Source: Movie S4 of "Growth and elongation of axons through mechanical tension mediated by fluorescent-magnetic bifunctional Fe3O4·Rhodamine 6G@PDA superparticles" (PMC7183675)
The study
The authors make fluorescent, magnetic superparticles (FMSPs: iron oxide nanoparticles and Rhodamine 6G, coated with polydopamine), load them into neural cells, and test what a magnetic pull does to neurites and axons.

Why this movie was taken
It shows the treatment group (FMSPs plus magnet) of the neurite orientation test in PC12 cells, a rat pheochromocytoma line used as a neuron model. In the methods, cells were seeded for 24 h, given 10 µg/ml FMSPs for 4 h, then placed beside a permanent neodymium magnet and assessed after 24 h. Single panel: green is taken to be FMSP fluorescence, overlaid on a grey transmitted-light image. The large labelled arrow gives the magnetic field direction (to the right); small white arrows were added by the authors to mark selected neurites. Straight lines are probably the dish's grid (not stated). Scale bar 200 µm. The frame interval, total duration and when filming began relative to magnet placement are not stated.

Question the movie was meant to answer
How do the neurites of particle-loaded cells behave over time in a magnetic field, in length and in direction?

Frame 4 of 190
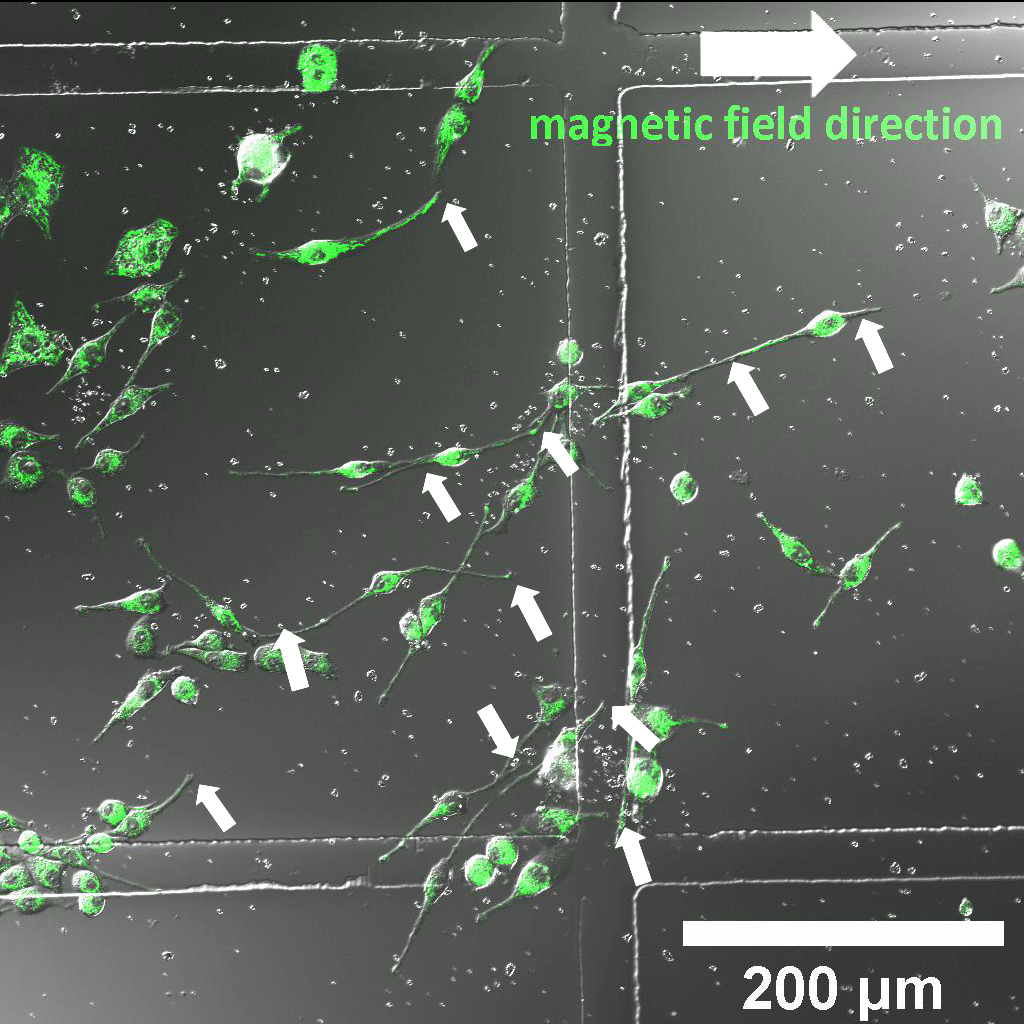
These PC12 cells have taken up FMSPs and already carry neurites, so the movie starts with an established population rather than bare cell bodies. A neurite is a microtubule-filled process led by an actin-rich growth cone, which pulls on its adhesions while membrane and tubulin are added behind it. In other neurons, sustained tension on a neurite promotes its elongation. The experiment asks whether a magnet pulling on internalised particles can supply a comparable cue and bias where processes point.

The FMSP signal fills the cytoplasm in grains and spares a rounded nucleus in many cells, as expected if endocytosed particles sit in endosomes and lysosomes. It also enters some neurites, so force could act within the processes as well as on the cell body, though probably more weakly where signal is sparse.

Many cells are spindle-shaped and bipolar, with processes reaching roughly 100 µm, some contacting neighbours; others are flat and spread, or round and without neurites, perhaps dividing or poorly attached. Many neurites lie oblique to the field, several run steeply across it, and bipolar cells point both toward and away from the magnet. Without a known start time, this pattern cannot yet be credited to the magnet; it is the baseline for later changes.

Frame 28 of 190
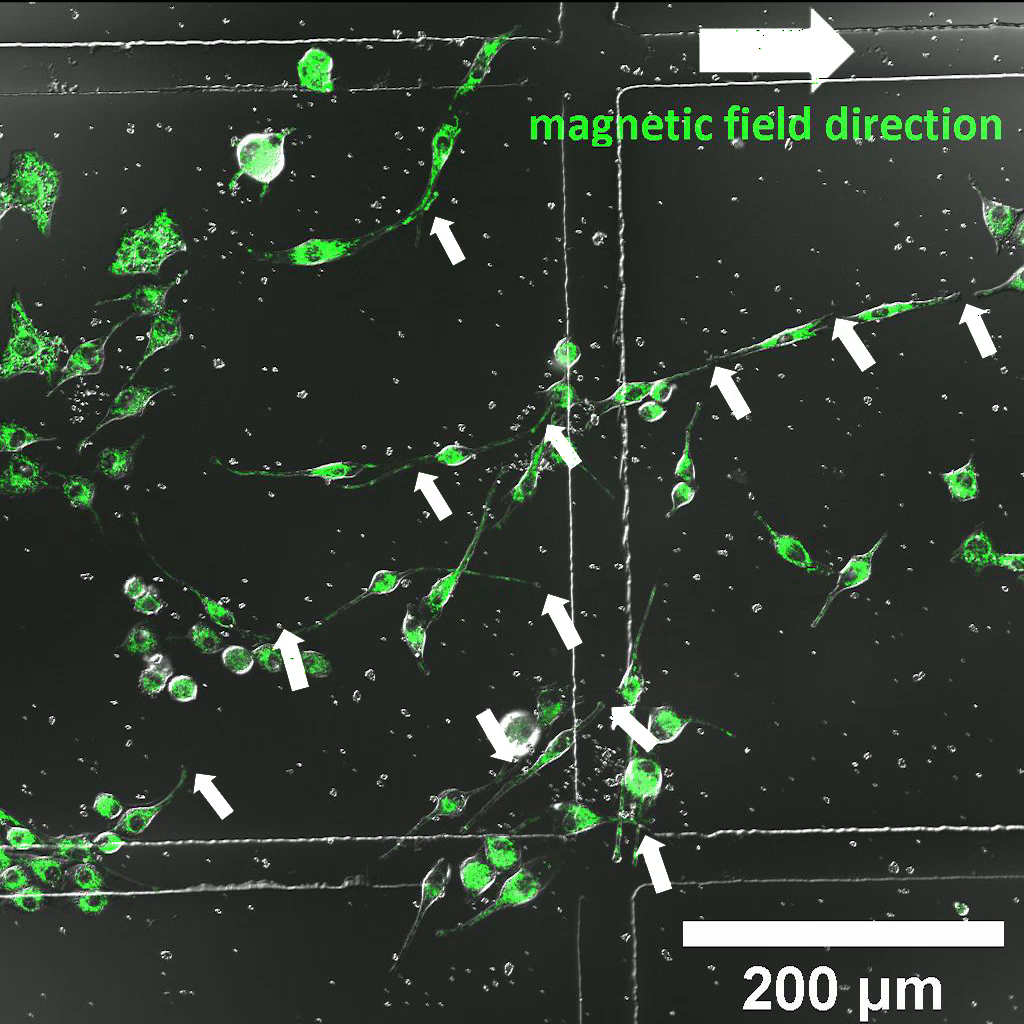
These loaded PC12 cells are still cycling, so some neurite growth here is rebuilding after mitosis. The spindle cell nearest the magnet on the long chain rounds up, divides in two, and both daughters re-flatten along the mother's old axis, perhaps following retained adhesions or the neighbour's process. The leading daughter then sends a neurite about 50 µm beyond the mother's tip, obliquely toward the magnet. Both daughters carry FMSP signal, so division shares the particles out and probably halves the pull available per cell.

The round cell below this chain also divides, confirming that at least one neurite-free cell was preparing for mitosis; one daughter grows a process steeply across the field. Further cells round and divide nearby and in the left-hand group.

Without dividing, one bipolar cell in mid-field lengthens its magnet-facing neurite by roughly 20 µm. Several others barely change. Growth toward the magnet is therefore real but selective, and does not yet show that the field steers it.

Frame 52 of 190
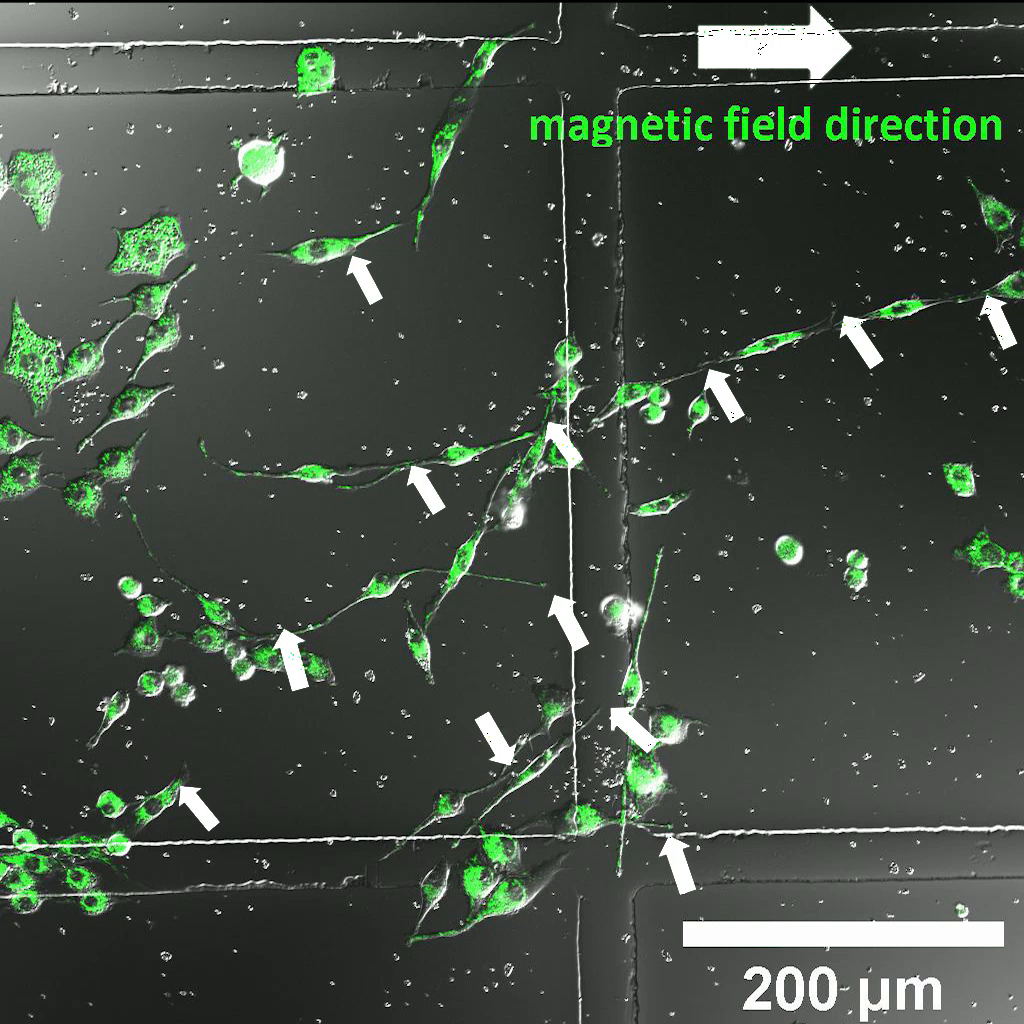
Mitosis now works against neurite alignment. The two bipolar cells between the long chain and the lower cells keep their processes for most of this interval, then quickly pull them in and round up; one already appears as a daughter pair. Rounding probably dismantles the microtubules and adhesions that sustain a neurite, and magnetic pull does not prevent it.

The two daughters below the chain part: one climbs to the chain, largely losing its process, while the other crawls slightly away from the magnet. Adhesion and motility therefore outweigh the field there.

Gains are local. The leading chain daughter's neurite now seems to meet the next cell, and a process near the lower grid junction lengthens by about 15 µm almost along the field. The lower-left arrowed neurite shortens mainly because its cell body advances toward a nearly stationary tip, suggesting traction on a held growth cone. Most other arrowed neurites change little.

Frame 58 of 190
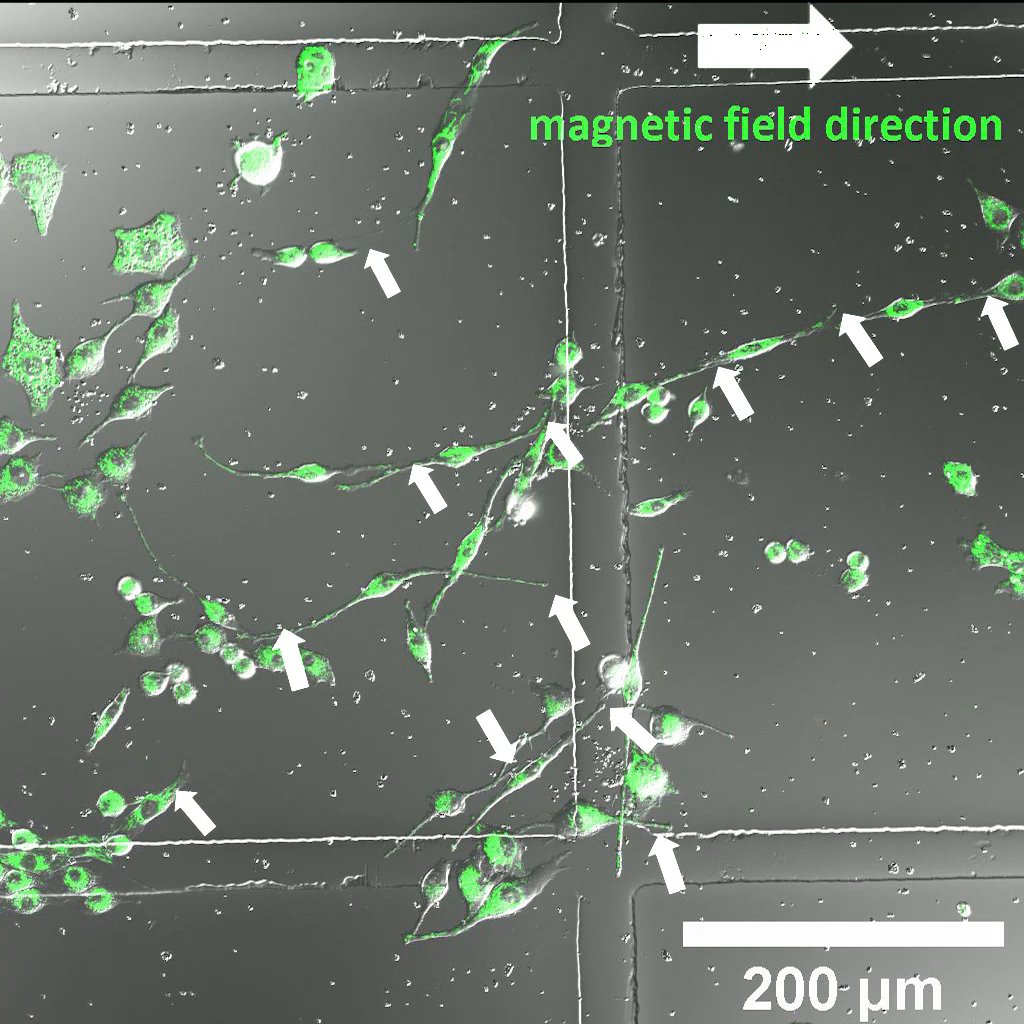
Mitosis again dismantles neurites, but this time the cells keep a memory of where they lay. The upper arrowed bipolar cell withdraws both processes within one frame, stays round for about two, then cleaves along its former long axis. Thin threads persist toward the old magnet-facing tip while it is round, probably retraction fibres on retained adhesions. In other cells such fibres orient the spindle and guide respreading, and both daughters already flatten along this line, supporting the earlier guess. Their near-alignment with the field is therefore largely inherited. The round cell right of mid-field also divides, confirming that its rounding was mitotic.

Other cells diverge. A cell above the lower junction extends a thin process roughly 20 µm toward the magnet, while one chain cell body slides about 10 µm away from it. A bright, weakly loaded round cell moves about 40 µm across the field, probably because it is poorly attached. The long neurite in mid-field holds its tip, so magnetic pull, if effective, is not advancing every growth cone.

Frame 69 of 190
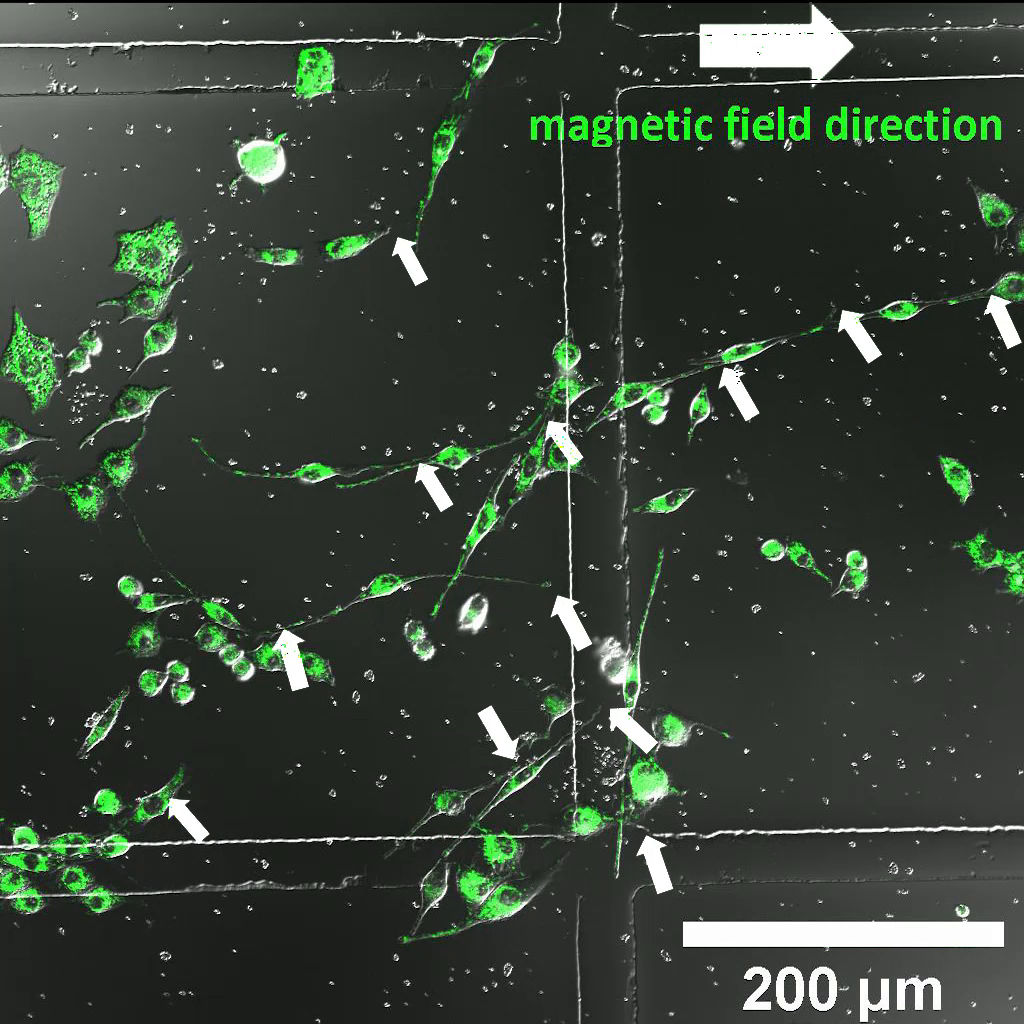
The upper daughter pair now rebuilds its processes along the mother's track, supporting the idea that retained adhesions guide regrowth. The daughters crawl apart in opposite directions, so their centres go from about 25 to 40 µm apart. Late in the interval, the magnet-facing daughter tapers and advances its tip roughly 20 µm toward the old tip. The magnet could assist this, but the sister moving the other way shows that migration after division sets much of the pattern.

Two more bipolar cells, one in the left group and one below the mid-field neurites, round up and divide roughly along their former long axes, which lie oblique or steep to the field. Mitosis therefore preserves unfavourable axes too. Right of mid-field, a daughter re-flattens and sends a short process obliquely magnet-ward.

Elsewhere, the chain cell body slides another 10 µm or so away from the magnet, and the process near the lower junction abruptly loses about 20 µm, undoing its earlier gain. A second poorly attached round cell, until now lodged against the mid-field processes, comes free and drifts about 60 µm, mainly across the field, while the one that moved before stays put. The darkened background, not new uptake, probably makes the FMSPs stand out more.

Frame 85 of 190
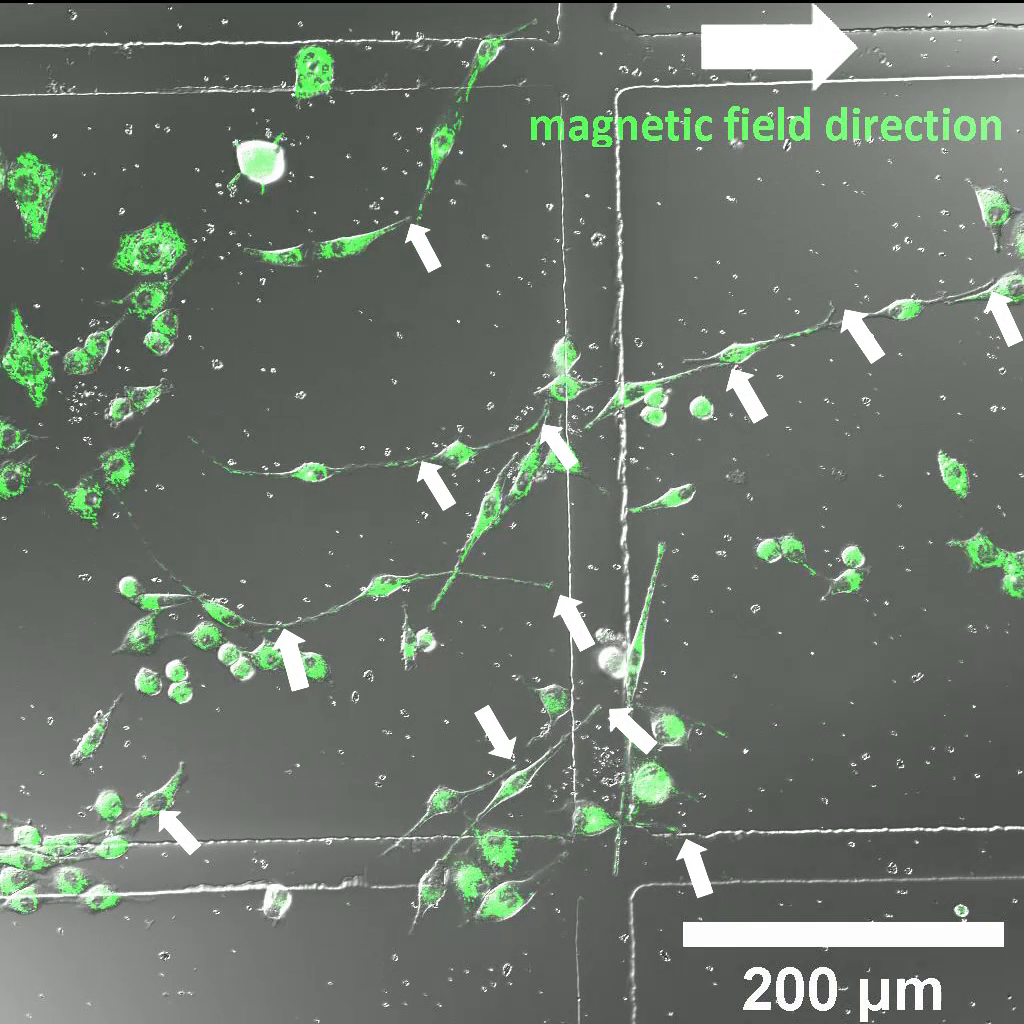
The upper pair's magnet-facing daughter now elongates rather than migrates: its body stays almost still while its tip gains about 15 µm, reaching the steep neighbour's process. Its sister no longer moves away. Growth-cone traction on the mother's old track, perhaps ending in adhesion to the neighbour, explains this as well as magnetic pull does.

The process near the lower junction also regrows about 20 µm along the field, so its earlier loss was a reversible growth-cone retraction. Below it, a long process facing away from the magnet stays put for most of the interval, then snaps back by about 40 µm within the last two frames, yet a nearby cell's process pointing the same way persists unchanged, so orientation alone does not decide survival.

Two more left-group bipolar cells round and divide in turn; the later pair re-flattens along its mother's axis. The divided cell below mid-field likewise regrows steeply across the field. The poorly attached cell drifts over 200 µm, partly away from the magnet, probably carried by fluid flow rather than magnetic force.

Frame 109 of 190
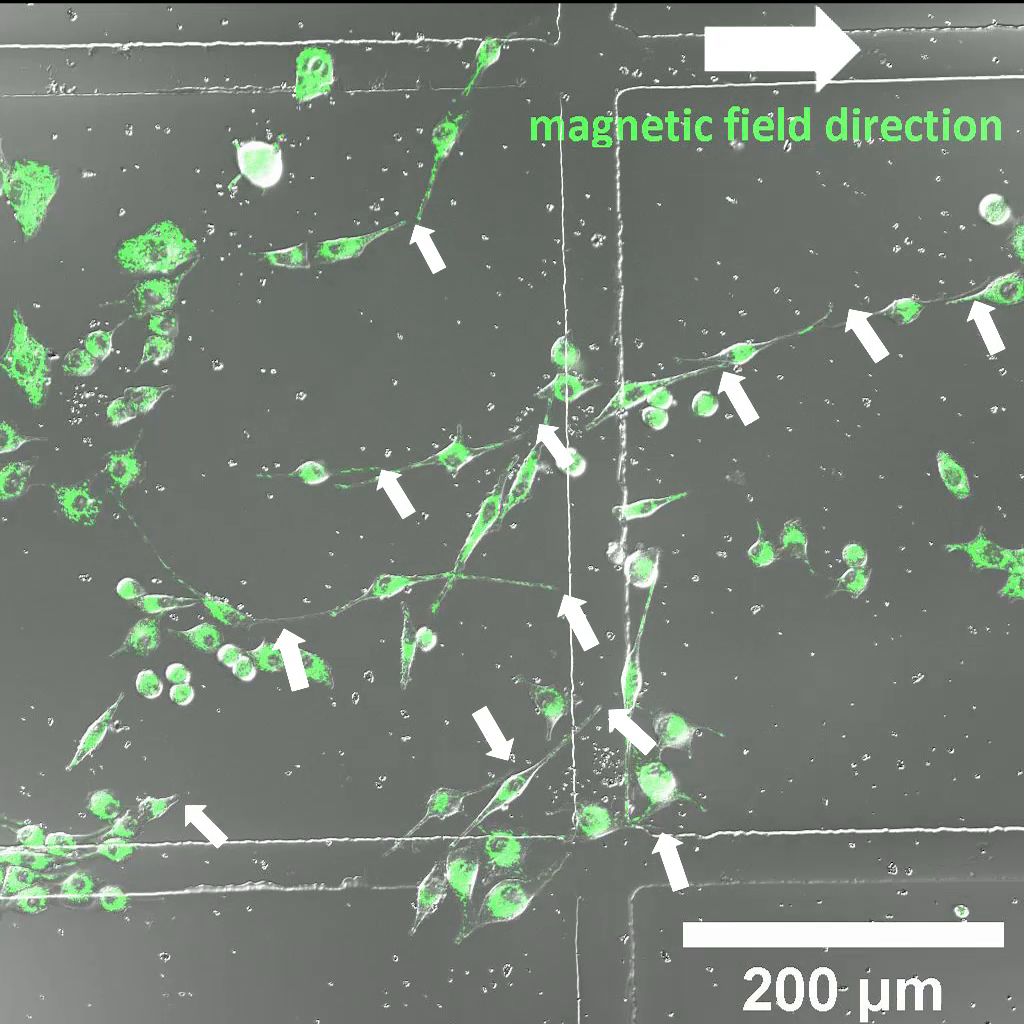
Several neurites now retract without their cells dividing, while mitosis removes another marked one. The left mid-field cell draws in about 45 µm of its process facing away from the magnet. The steep bipolar cell near the lower junction quickly loses about 30 µm of the process that crossed the grid line, and the junction process first gains roughly 10 µm toward the magnet, then abruptly loses about 25 µm. Loss in several directions suggests failing adhesion or microtubule support more than selection by the field.

The lower-left arrowed cell withdraws its neurite, rounds and divides, so the arrow that follows marks a short process on a daughter rather than the original neurite. A cell beside the mid-field chain also withdraws its process and rounds up late, and the cell near the magnet above the chain does the same, both probably for mitosis.

The small bipolar cell right of mid-field gains a magnet-pointing process the opposite way from magnetic towing: its soma slides about 20 µm away from the magnet, and a process now tapers behind it. Actomyosin-driven soma movement against attachments probably explains this, so direction alone cannot reveal force. The long mid-field neurite and the oblique one near the lower junction hold their tips, while another bright round cell shifts about 60 µm across the field.

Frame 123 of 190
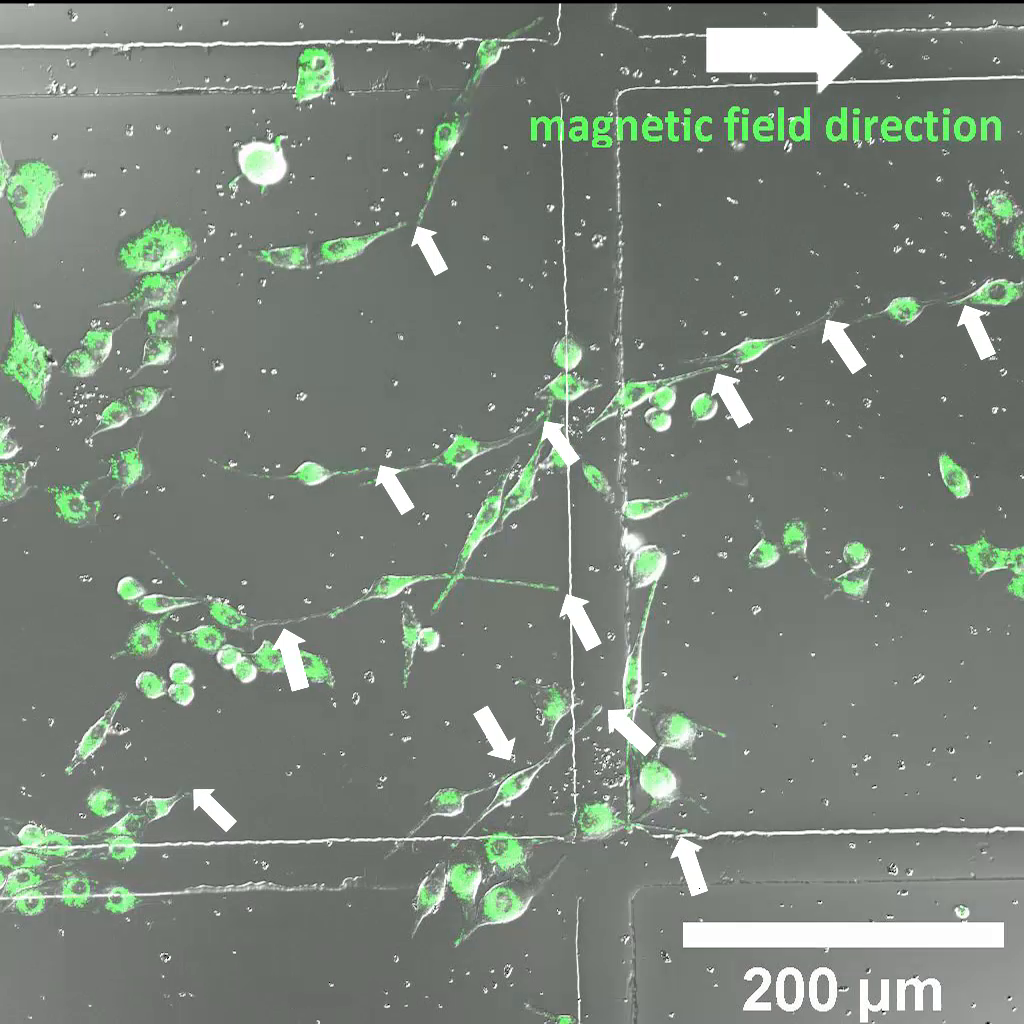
Neurites lost in the previous interval now regrow, so those retractions were part of reversible probing rather than permanent pruning. The process near the lower junction gains roughly 20 µm along the field, but the left mid-field cell regrows about 30 µm directly away from the magnet, so any magnetic bias does not stop growth the other way. The uppermost cell keeps its thin process of about 30 µm, which points obliquely toward the magnet. Meanwhile, the long process linking the left group to the cells below parts early: its upper 40 µm or so disappears, leaving a particle-bearing process of about 45 µm on the lower cell, pointing obliquely away from the magnet.

The rounded cell near the magnet quickly splits and its daughters spread, confirming mitosis; neither yet has a long neurite. The round cell beside the mid-field chain also divides, and one daughter flattens into a small spindle along the line of the mother's withdrawn process, again as if guided by retained attachments.

The rear daughter cell of the chain slides about 8 µm magnet-ward, while the most magnet-near cell moves a similar distance back and the cell between them stays put. Opposite movements along one chain fit individual traction or tension between the cells better than uniform towing.

